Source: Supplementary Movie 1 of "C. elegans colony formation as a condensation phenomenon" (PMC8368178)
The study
The authors place C. elegans worms on agarose without added bacteria at different population densities, film how they move and distribute themselves over the surface, and compare this with a simple mathematical model.

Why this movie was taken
It is the high-density condition for adult worms (seeded at 0.18 worms/mm²); a companion movie shows a low density. N2 Bristol (wild-type lab strain) adults were grown in liquid culture, washed, put on a fresh 2% agarose plate, excess liquid was removed and the worms were gently dispersed with a soft sponge. The methods describe imaging such plates from a flatbed scanner at 1200 dpi. Single panel, no fluorescent marker: worms appear dark on a pale background. The small grey objects among the worms are not explained. The printed clock is min:s and runs from 00:00 to 24:00; 33 frames, so about 45 s apart if evenly spaced. Scale bar 2 mm.

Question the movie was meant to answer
How does the spatial arrangement of adult worms at this density change, if at all, over 24 min without added bacteria?

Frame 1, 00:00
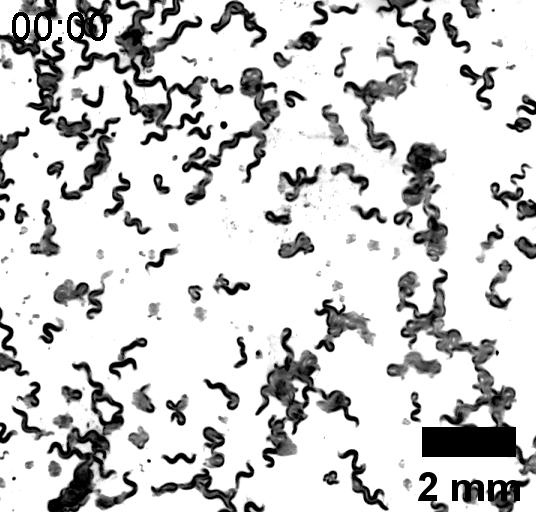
Each adult *C. elegans* crawls on its side. Motor neurons drive alternating dorsal and ventral muscle contractions, so a bending wave passes along the body and pushes against the thin water film that holds the worm to the agar. From other work, worms recently taken off food search locally with frequent reversals and sharp omega turns, then make longer runs. They also sense oxygen, carbon dioxide, pheromones and touch. N2 carries a gain-of-function NPR-1 receptor variant that suppresses aggregation on bacterial lawns, whereas strains with low NPR-1 activity clump there (PMC6522220). The experiment asks whether crowded N2 adults, without added bacteria, spread out, stay as seeded or gather.

At the start the population is already patchy but not organised into one structure. Many worms lie alone in sinusoidal postures, and a few are looped, as in a turn or coil. Others touch in branching chains and clumps, the densest a dark heap at the lower left, while the middle is sparse. These contacts could be left over from liquid seeding, held by shared water films, or early behavioural attachment; one frame cannot separate these. Worms cover about a fifth of this 124 mm² field, roughly 250 single-worm footprints, against the 22 or so that 0.18/mm² predicts, so crowding here is about ten times the nominal density.

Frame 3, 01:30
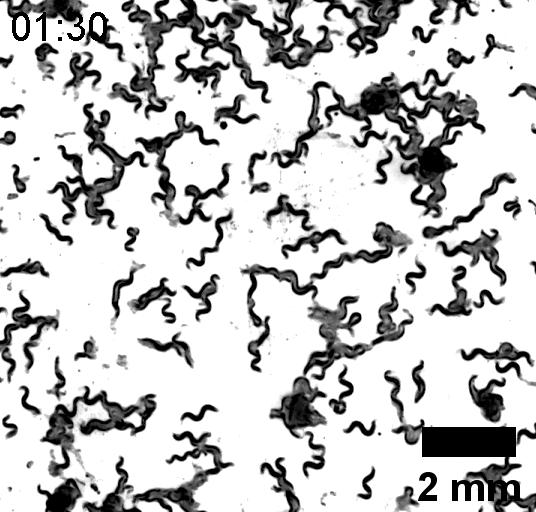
The worms are crawling vigorously and swapping contacts, while a few clumps persist and thicken. Most chains change layout within 45 s. From other work, an adult off food can crawl several millimetres in that time, so individuals cannot be followed here and turnover has to be read from the chains. Against this flux, the clump in the upper right half and the one below the centre stay in roughly the same place and become denser, with worms projecting from their edges. By 01:30 another compact clump lies beside the first. Worms there are probably piled on one another, arriving faster than they leave. The densest starting heap, at the lower left, goes the other way: by 00:45 it has spread into a smaller, looser group along the field edge, so its seeding density did not hold it together.

Fewer worms are tightly looped and more are extended, worms have moved into the sparse middle, and most of the small grey patches have gone. They were probably residual liquid soaking into the agar, leaving thinner films that give worms better traction. Such films could also hold touching bodies together by capillarity, as surface tension of the water around colliding *C. elegans* does elsewhere (PMC6379388). Slowing on contact or sensing of oxygen or carbon dioxide could contribute, but these frames do not distinguish them.

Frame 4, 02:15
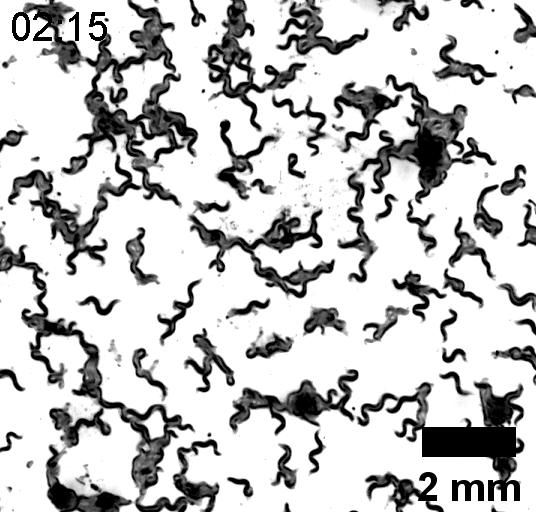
Clumping is reversible at this stage: worms are leaving some clusters while others gain. Of the two neighbouring clumps in the upper right half, the upper one has loosened into a flatter group with less dark, piled-up worm mass. The lower one has become larger and darker, with chains of worms attached to its margin. Worms may have moved directly between them, but individuals cannot be traced across 45 s. The earlier idea that arrivals exceed departures therefore does not hold for every clump.

In the upper left, worms that formed thin branching chains now include two thicker tangles, still linked to neighbours by single bodies. The clumps below the centre and at the lower left persist, while many single worms remain free to exchange. Probably, a worm surrounded by more bodies has more contacts holding or slowing it, so dense clumps lose members less readily. Grey margins between touching worms could be shared water, but movement during scanning could also produce them.

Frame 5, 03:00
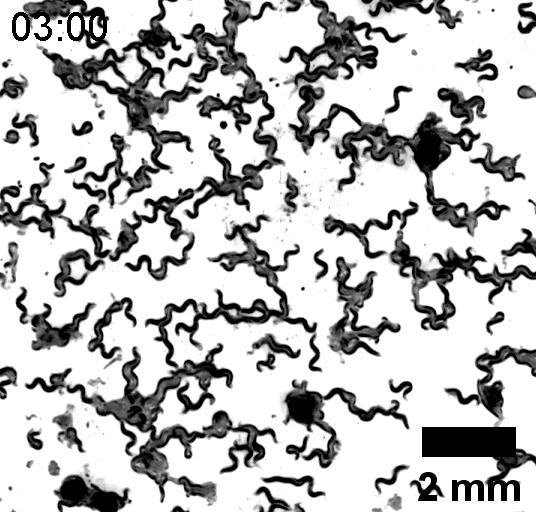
The population is separating into a few lasting, compact cores and a mobile network that rebuilds itself around them. The core in the upper right half has stayed in place but lost its flatter upper lobe, and is now a compact, dark mass with chains attached at its margin. The clump below the centre has also rounded up and lost the chain along its left side, while the lower-left pair has become two denser balls. The worms there are probably stacked several bodies deep. Rounding reduces exposed edge, as expected if shared water or contact draws bodies together, although loosely held outer worms leaving could give the same shape.

Density does not guarantee survival: the dark clump near the right edge has shrunk. The two upper-left tangles that had thickened have been replaced by a differently arranged network, so they were not stable nuclei. The network is still being fed: worms now cover about 27% of the agar, up from 20% at the start, while a single worm's footprint has not grown. Worms are therefore probably entering from outside the field, although grey films between bodies add some of this area. Many worms still crawl alone or in chains, able to feed or drain the cores.

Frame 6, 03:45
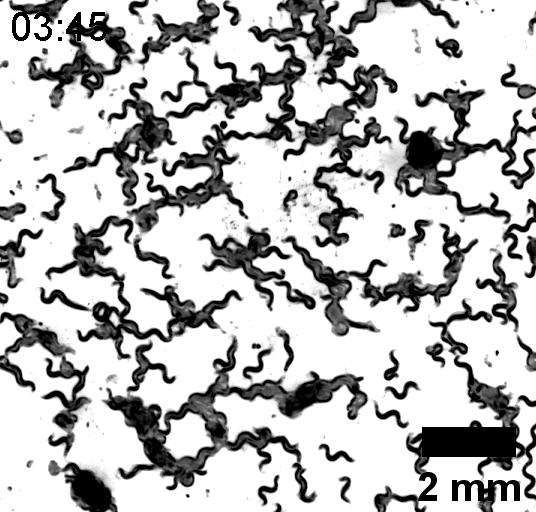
The cores are still exchanging worms and can change form within 45 s. The compact ball below the centre has opened into a looser, elongated mass within a chain of worms, so my earlier description of it as a lasting core was premature. Its members probably crawled out along attached neighbours faster than others replaced them. At the lower left, the two adjacent balls are now one larger oval mass; they probably coalesced, although one could have drained into the other. The core in the upper right half persists in place and is rounder, despite losing the chain on its left and gaining worms below.

Between cores, worms have rearranged into thicker cords, including a ring around bare agar at the lower left. Several groups have grey areas with smooth, curved margins bridging bodies, which fits shared water films pulling worms together, though movement during scanning could still contribute. Many single worms remain free.

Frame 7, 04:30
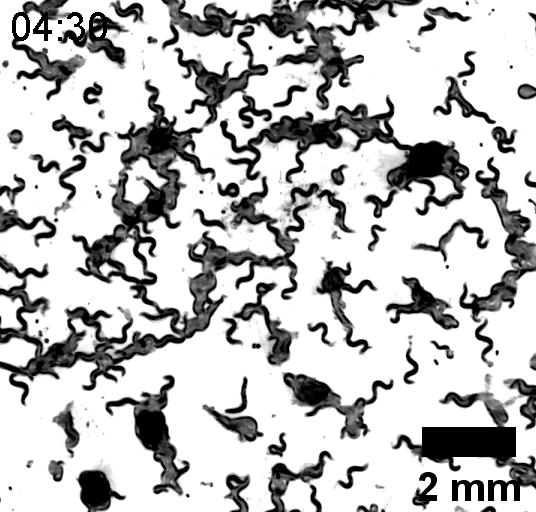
The worms' network is condensing into separate cores in the lower part of the field. The ring of worms around bare agar has broken up, and a dense, dark core with a short tail now sits on its former left side. Worms probably crawled along touching neighbours into this crowded segment, perhaps helped by shared water pulling the cord shorter, while others left. The chain joining it to the clump below the centre is gone, and that clump is again a compact spindle, so its opening at 03:45 did not lead to dispersal. The lower-left core is also more compact, and more agar now lies bare between these cores.

Elsewhere worms are still assembling cords: a long one runs from the left edge toward the centre, and a new ring with dark nodes has formed in the upper left. The persistent upper-right core is broader and joined to a thick cord, a possible supply route, although the direction of traffic cannot be seen.

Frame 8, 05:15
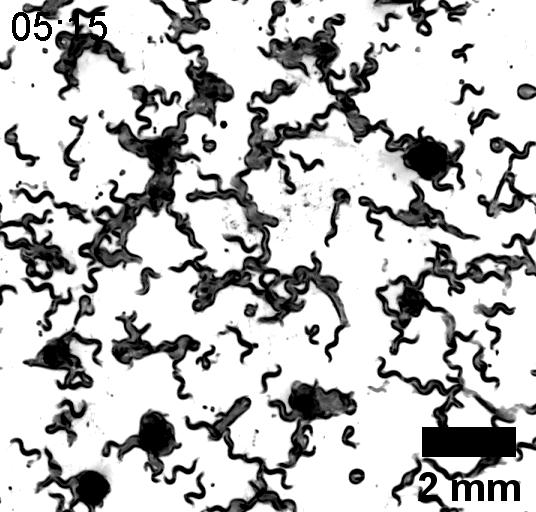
The worms' compact cores are now much longer-lived than the cords between them. The upper-right core and the two lower-left cores have stayed in place and become rounder, while the long cord from the left edge has broken up. In its place are a clump with a dark centre near the left edge, a short branched fragment, and a looser tangle near the middle of the field. Worms probably left the thin stretches, where each body has few neighbours, while crowded stretches held theirs; shared water drawing bodies together could also break a cord this way.

The upper-left ring has closed into a thick, dark column, so its worms were condensing around the nodes. Another small core is darkening to the right of the central tangle. The thick cord beside the upper-right core has become thin chains without visibly enlarging that core, which weakens my supply-route idea, although stacking could hide arrivals. Many worms remain free or in chains.

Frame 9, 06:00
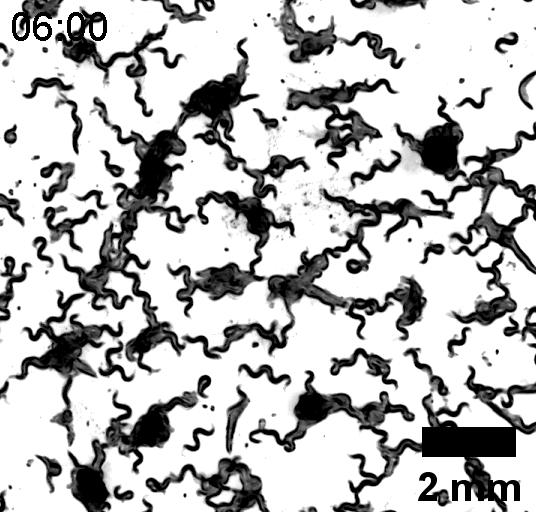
The worms in the upper left are condensing into new compact cores, while the cords through the middle keep dissolving. The thick column has shortened into a dark mass, and the clump above it has grown larger and darker; only a thin bridge now joins them. The arch near the top-left corner has likewise become a small dark clump with thin chains. In each case worms probably moved into the crowded part and stayed, or shared water drew them together.

The branching cord that reached the upper-right core has broken into a flat band, a tangle and free worms. The core has shifted slightly without obvious growth, so the cord's worms did not all drain into it. A new dark node has formed where part of the central cord lay.

Small cores remain unstable: the one I called darkening, right of the central tangle, has opened into a paler crescent, and the left-edge clump has spread out. The larger cores persist, consistent with retention rising with crowding.

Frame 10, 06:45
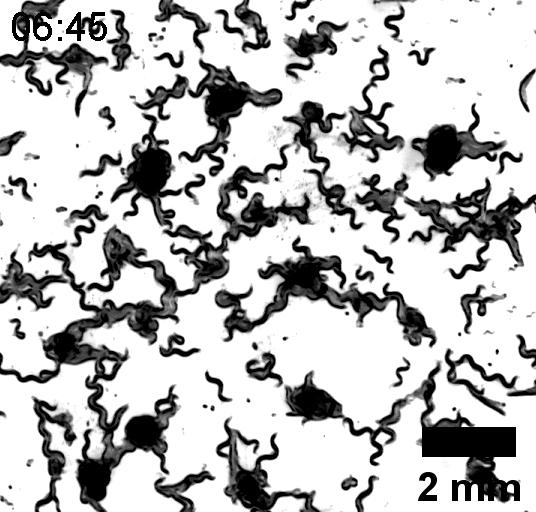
The worms are turning more of their network into compact cores, with crowded segments pulling in or keeping members while the bridges give way. The upper-left column has become a round, dark ball with single worms radiating from it, and its bridge to the clump above has gone, so for now the two are condensing separately. The central tangle, the looser left-hand clump and the ring at the bottom have each gained a dark core, probably as worms stacked where many bodies already touched. The older core below the centre has also grown: most of the chains on its right have gone and its dark mass is larger, though more angular, as if it drew attached worms in.

Cores can also shift as whole units. The two lower-left masses now sit closer together, their centres about 1.4 mm apart instead of 1.8 mm, joined by a grey bridge of worms. Crawling worms or shared water pulling along that bridge could draw them together, though uneven gain and loss at their edges could look the same.

Small nodes still fail: the top-left clump has paled into a cord, and the central node has loosened into chains. The upper-right core persists.

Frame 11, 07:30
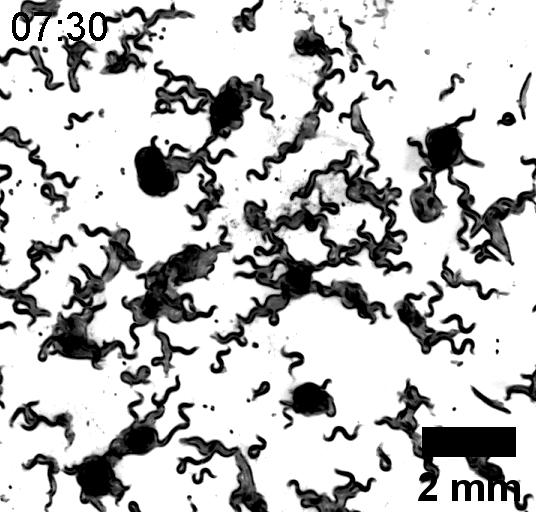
The worms in the larger cores are packing more tightly while the network between them keeps turning over. The upper-left core is now a broader, smooth oval, and most of the worms that radiated from it have gone, either drawn in or crawled away. The core below the centre has gone from angular to rounded, shed its chain and darkened in the middle, as if its recent arrivals have settled into a deeper stack. Smooth outlines fit a shared water film pulling bodies inward, though worms turning back at the edge could produce them too.

The two upper-left cores are linked again by a thin chain that runs from a grey arm of the lower one, so their separation was not final. The lower-left pair remains bridged but unmerged, its upper member now smaller and paler, perhaps losing worms to the other.

Elsewhere, the left-hand cord has broken and a broad grey sheet of bodies, less deeply stacked than a core, lies near its former right end. The bottom node has loosened, and a grey clump now hangs below the upper-right core.

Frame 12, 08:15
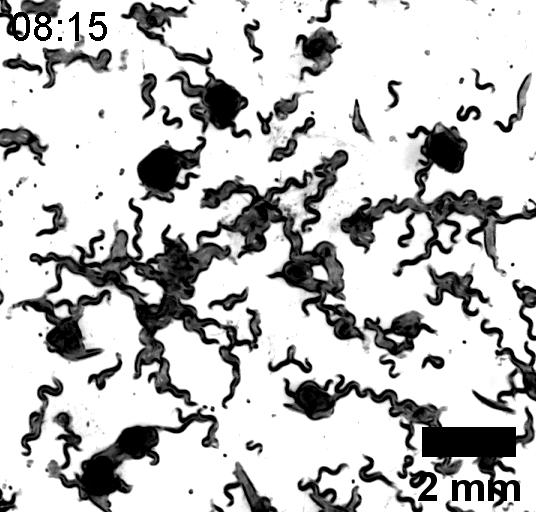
The worms in the largest cores keep condensing while those in smaller, well-connected clumps spread back out. The two upper-left cores are now rounder and have lost side worms, and the contact between them has shrunk to a few bodies at most. In contrast, the dark core that formed in the central tangle has opened into a ring of worms around bare agar, and the core below the centre has become paler and more ragged, with a chain attached to its right. Worms probably left along attached neighbours faster than others replaced them, so chains can drain cores as well as feed them.

The broad sheet to the left has become a hub with long branches. The grey clump below the upper-right core is gone and a thick cord now runs below it; its worms may have joined that cord, since the core has not clearly grown. The upper lower-left core is dark again, so its paling at 07:30 was not sustained loss.

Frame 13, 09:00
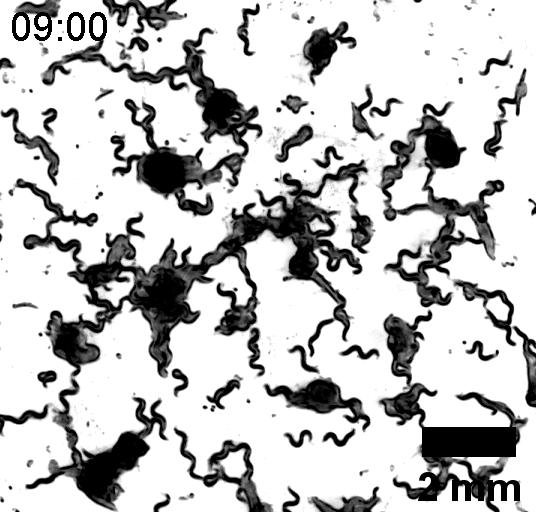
The worms are now gathering into larger joined masses, both by condensing a hub and by joining neighbouring cores. The lower-left pair has become one continuous dark body with two lobes, after several minutes bridged. Worms probably filled the bridge until they were stacked as deeply there as in the cores, while shared water or crawling drew the lobes together.

The branched hub left of the centre has shortened most of its arms and gained a dark middle. A thick cord now ties it to the central tangle, which has darkened too. Smooth, concave margins span the worms projecting from the hub, as expected if a shared film pulls bodies inward. At 08:15 I suggested well-connected clumps spread back out; this hub shows that branches can also be drawn in.

The worm ring around bare agar has been replaced by a compact node below the tangle, probably its collapsed remains. Meanwhile the cord below the upper-right core has thinned, and new chains touch the upper-left cores, so exchange continues.

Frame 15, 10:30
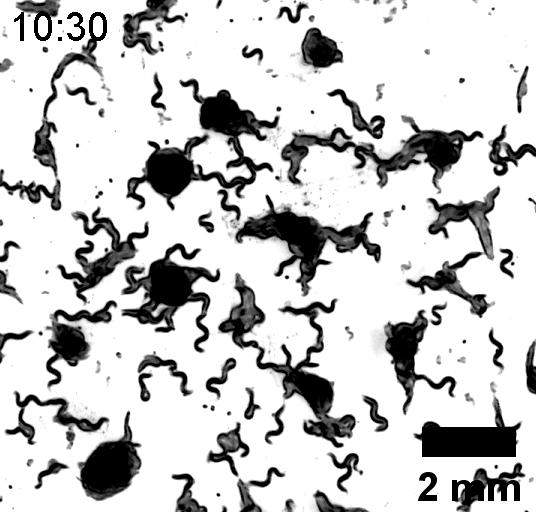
The worms at the lower left have completed a merger: the two-lobed mass became pear-shaped by 09:45 and is now a smooth oval with almost no attached worms. This resembles two drops coalescing. Shared water pulling the edge inward probably helped, while the worms' own movement let the packed bodies rearrange; neither can be measured here.

Proximity seems to decide who merges. The small node below the central tangle was absorbed into it, making a broad, dark mass. The hub farther left instead contracted into a round core ringed by projecting worms, while its cord to the tangle thinned and then broke. The 09:00 idea that the hub and tangle were joining was therefore premature; each end probably retained worms better than the long bridge.

The core below the centre and the mass to its right have also darkened. The old upper-right core now has a smaller dark centre with a broad grey band beside it, so even persistent cores can probably lose or spread out worms.

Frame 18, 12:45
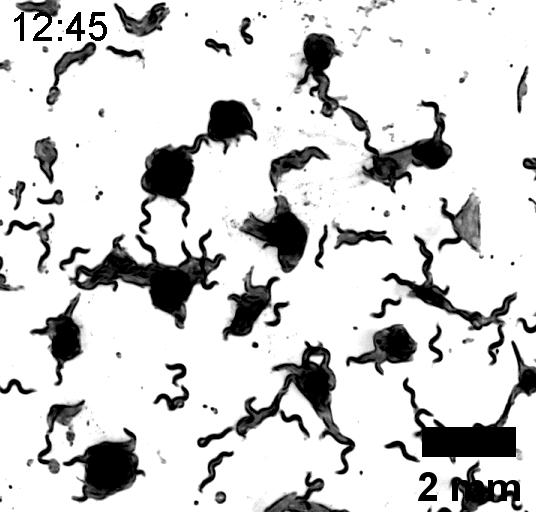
The worms are now condensing locally while long links between cores keep failing, so the population is becoming a set of separate aggregates. The central tangle pulled in or lost its side chains, and by 12:00 its dark part was a compact core; it is now comma-shaped, with short grey flanges. Left of it, the hub joined the neighbouring band of worms and briefly linked to cores on both sides. Those outer links then broke, while the band stayed attached as a thick, dark arm. Worms near a core probably stay held by contacts or shared water, whereas those in a thin bridge part easily.

Worm cover has fallen from about 21% to 18% since 10:30, mainly because chains such as the long left-hand one fragmented and their worms stacked into cores; some may also have left the field. Worms crawling alone are about as common as before, so chains are shrinking without a visible fall in lone worms. Exchange continues: the core below the centre lost its chains, then grew new long ones, and the smooth lower-left core again has worms projecting. A small, round core near the top edge has stayed dark since before 09:00, so small size alone does not doom a core. The upper-left pair remains unmerged despite lying close together and touching through a single-worm link, so proximity alone does not decide merging, as I suggested at 10:30.

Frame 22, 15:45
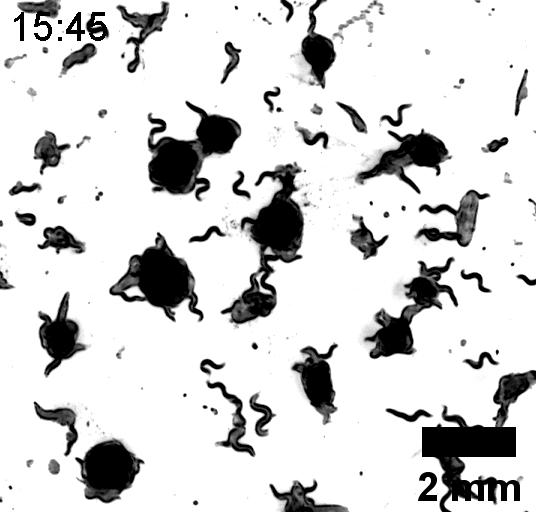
The worms in the biggest cores are drawing their attached arms into the main mass. The hub left of the centre regained a link to the core at its lower left, lost it by 14:15, then shortened its thick arm until most of it had joined a larger, darker oval. The comma-shaped central core likewise rounded up and broadened, and the core below the centre lost its long chains.

The upper-left pair, which I described as unmerged, is now moving together: a single-worm link thickened by 14:15, then shortened until the cores touched across a smooth, concave neck. A shared water film pulling at that neck, helped by worms crowding into it, would explain this; both dark masses remain distinct, so merging is incomplete.

Small groups still go either way. On the right, a cord condensed into a node now bridged to its neighbour, while the clump below the central core loosened and paled, probably losing worms.

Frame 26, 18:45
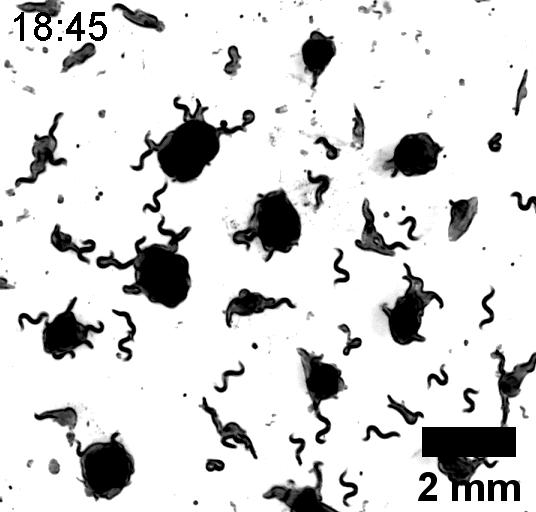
The worms have completed two more mergers, both between cores already linked by short, broad bridges. The upper-left pair's neck filled in until the two were one elongated mass by 17:15, which then became a smooth oval. On the right, the bridge shortened, the cores met by 17:15, and they now form one compact core with a few worms trailing. Each merged body sits close to the area-weighted midpoint of the two it replaced, so the cores came together; one did not simply drain into the other. Fast joining followed by slower rounding fits a shared water film pulling on packed worms whose movement lets them rearrange. The merged upper-left body's outline shrank while it rounded, probably because its worms stacked more deeply.

The upper-right core drew its grey arm into a second dark lobe, then rounded up, recovering from its decline at 10:30. The central core lost its lower link and absorbed its upper arm. Deep stacks now make up more than a third of all worm-covered area.

Small groups differ in fate. The loose clump below the central core balled up, then spread out again, but the round core near the top edge has stayed compact at about 0.4 mm², and several thin bundles of a few worms in grey film lie almost unmoved. Single worms still crawl between aggregates, and fresh ones project from merged cores, so capture is not complete.

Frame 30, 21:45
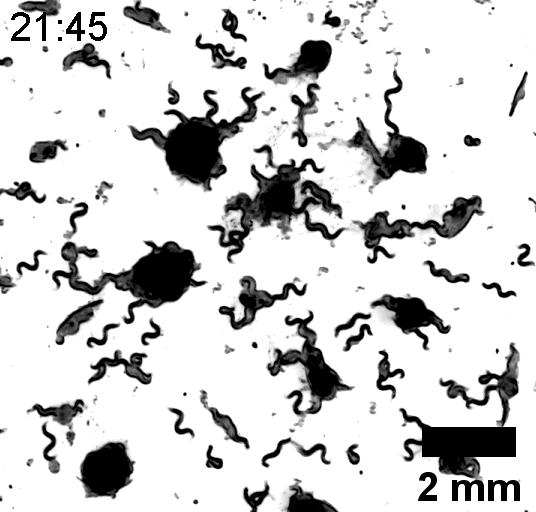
The worms are now leaving several established cores faster than they join, so the trend toward fewer, more compact aggregates has partly reversed. The central core sheds chains from 19:30 onward but stays compact until about 21:00. It then opens quickly: its deeply stacked centre drops to about half its former area by 21:45, fringed by pale, thinly stacked bodies and radiating worms. The core at the hub's lower left unravels by 20:15 into a broad cord reaching the hub, then a thinning tail, and is gone by 21:45. Some of its worms probably entered the now broader hub, while others crawled free. The upper-right core and the merged right-hand core lose stacked area too, but more gradually.

Free worms and chains are more numerous, and worm cover has risen from 14% at 18:45 to 17%, as expected when stacks spread into single layers, though arrivals from outside the field could add to it. The worms may be crawling harder, or the shared film may be weakening as it dries; in other work, raising humidity strengthened the attraction between *C. elegans* (PMC6379388). Falling oxygen inside cores could also drive exit, but none of these is measured here. The merged upper-left core and the smooth lower-left core remain intact. The lower-left core has about the same area as the central core had, so size does not by itself explain which one failed.

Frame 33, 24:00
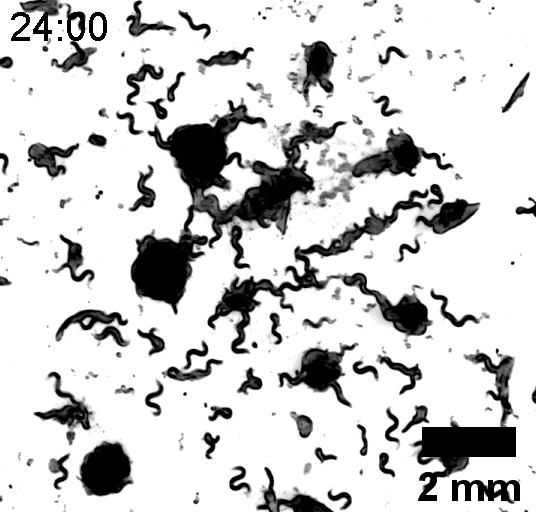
The worms are redistributing among cores: the largest hold or grow, the central one partly regathers, and several smaller ones keep losing members. The central remnant splits into two dark lobes by 22:30 with a chain toward the upper-right core, loses that link, then gains arms. By 24:00 it is a broader, elongated mass joined to the upper-left core by a grey bridge, though its deeply stacked part is still only about two thirds of what it was at 18:45. Worms probably returned along these arms, aided by shared water. Meanwhile the stacked centres of the upper-right core and the small core near the top edge have each fallen by about a third since 21:45, so exit has not stopped. Ragged grey patches now lie to the right of the central core; similar ones formed a wavy row like a worm's track at 15:45, so they are probably liquid left by crawling worms, though debris or brood is possible.

The hub loses its short-lived chains to the node below, rounds up and gains stacked area, while the smooth lower-left core barely changes.

Over 24 min, the crowded adults went from scattered chains to several deeply packed aggregates, through capture, retention and merging. Many free worms, new cords and loose clumps remain, so exchange continues and no steady state is evident. The movie cannot separate capillarity from contact or gas sensing.

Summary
Wild-type adults on bacteria-free agarose crawl by body undulation. They meet, touch, and either stay or leave. At 00:00 they lay singly, in branching chains and in clumps, some perhaps left from seeding. Over the first minutes contacts turned over rapidly and worm cover rose from about 20% to 27%, probably as worms entered the field. Crowded spots held their members longer, and by 03:45 to 07:30 several had become dark, compact cores, probably stacked several worms deep. The cords between cores kept forming and breaking.

Nearby bridged cores then merged: the lower-left pair by 10:30, and the upper-left and right-hand pairs by 18:45. Bare agar opened around them as cover fell to 14%, and deep stacks grew to more than a third of the worm-covered area at 17:15. Loose clumps often dissolved, but a small round core near the top edge lasted from about 09:00 to the end. Retention was never absolute: the central core opened at about 21:00 to 21:45 and only partly regathered, and the upper-right core, present from the first minutes, lost about half its stacked area between 18:45 and 24:00 while the largest cores held or grew. Aggregation is therefore a dynamic balance of capture, retention, merging and escape. Shared water films probably help pull bodies together, but slowing on contact or responses to gases or pheromones could contribute.

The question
Yes, the arrangement changes: crowded adults gather into several dense, coexisting aggregates within 24 min without added bacteria. The movie answers this clearly for this field. Compare the chains at 00:00, cores within a network at 03:45 and 07:30, separated aggregates at 12:45, and large round cores among free worms at 24:00. The change is neither one-way nor finished: deep stacks fell from over a third of worm-covered area at 17:15 to about a quarter from 21:45 onward.

Density matters, at least between these two plates: in the companion low-density movie (0.01 worms/mm²) only about three to ten worms were in view at a time and none formed a lasting cluster, only brief contacts between worms. Two movies do not locate a threshold. Both fields hold several times more worms than their nominal densities predict, about tenfold here. Why worms gather, and how individuals decide, cannot be seen.

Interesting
1. Cores merge like drops: a bridge thickens, a neck fills and the body rounds up (07:30 to 10:30, 15:45 to 18:45). The lower-left merger kept its total area near 1 mm² and rounded within about 90 s of joining. The worm mass may have an effective surface tension. The merging is clear; the cause is uncertain. In earlier work on *C. elegans* networks, surface tension of water held colliding worms together, but killed worms on agar formed no pattern (PMC6379388), so motility is probably needed too. Compare neck growth in live and immobilised worms, and with surfactant.

2. Some worms seem trapped in water. Near the upper right edge, what appears to be a single worm lies curled around a grey film from about 03:00, opens into a crescent at 06:00, then lies straight with a grey bump on its side from 07:30, never leaving in the remaining time. Its changing posture argues that it was alive at first; whether it later tired, died or was held is unknown. Thin grey sheets of a few worms also stay nearly fixed for many minutes. Capillary binding may trap worms passively; I am moderately confident. Vary humidity and film thickness, and use higher magnification.

3. The central core failed abruptly while the lower-left core, of nearly equal area, barely changed. Size alone therefore does not set survival; drying, low internal oxygen, arousal or traffic through attached chains could trigger exit. This is a guess from one event. Measure oxygen inside cores, control ambient oxygen, and compare *npr-1* and oxygen-sensing mutants, tracking a sparse fluorescent subset to obtain entry and exit rates against core size.

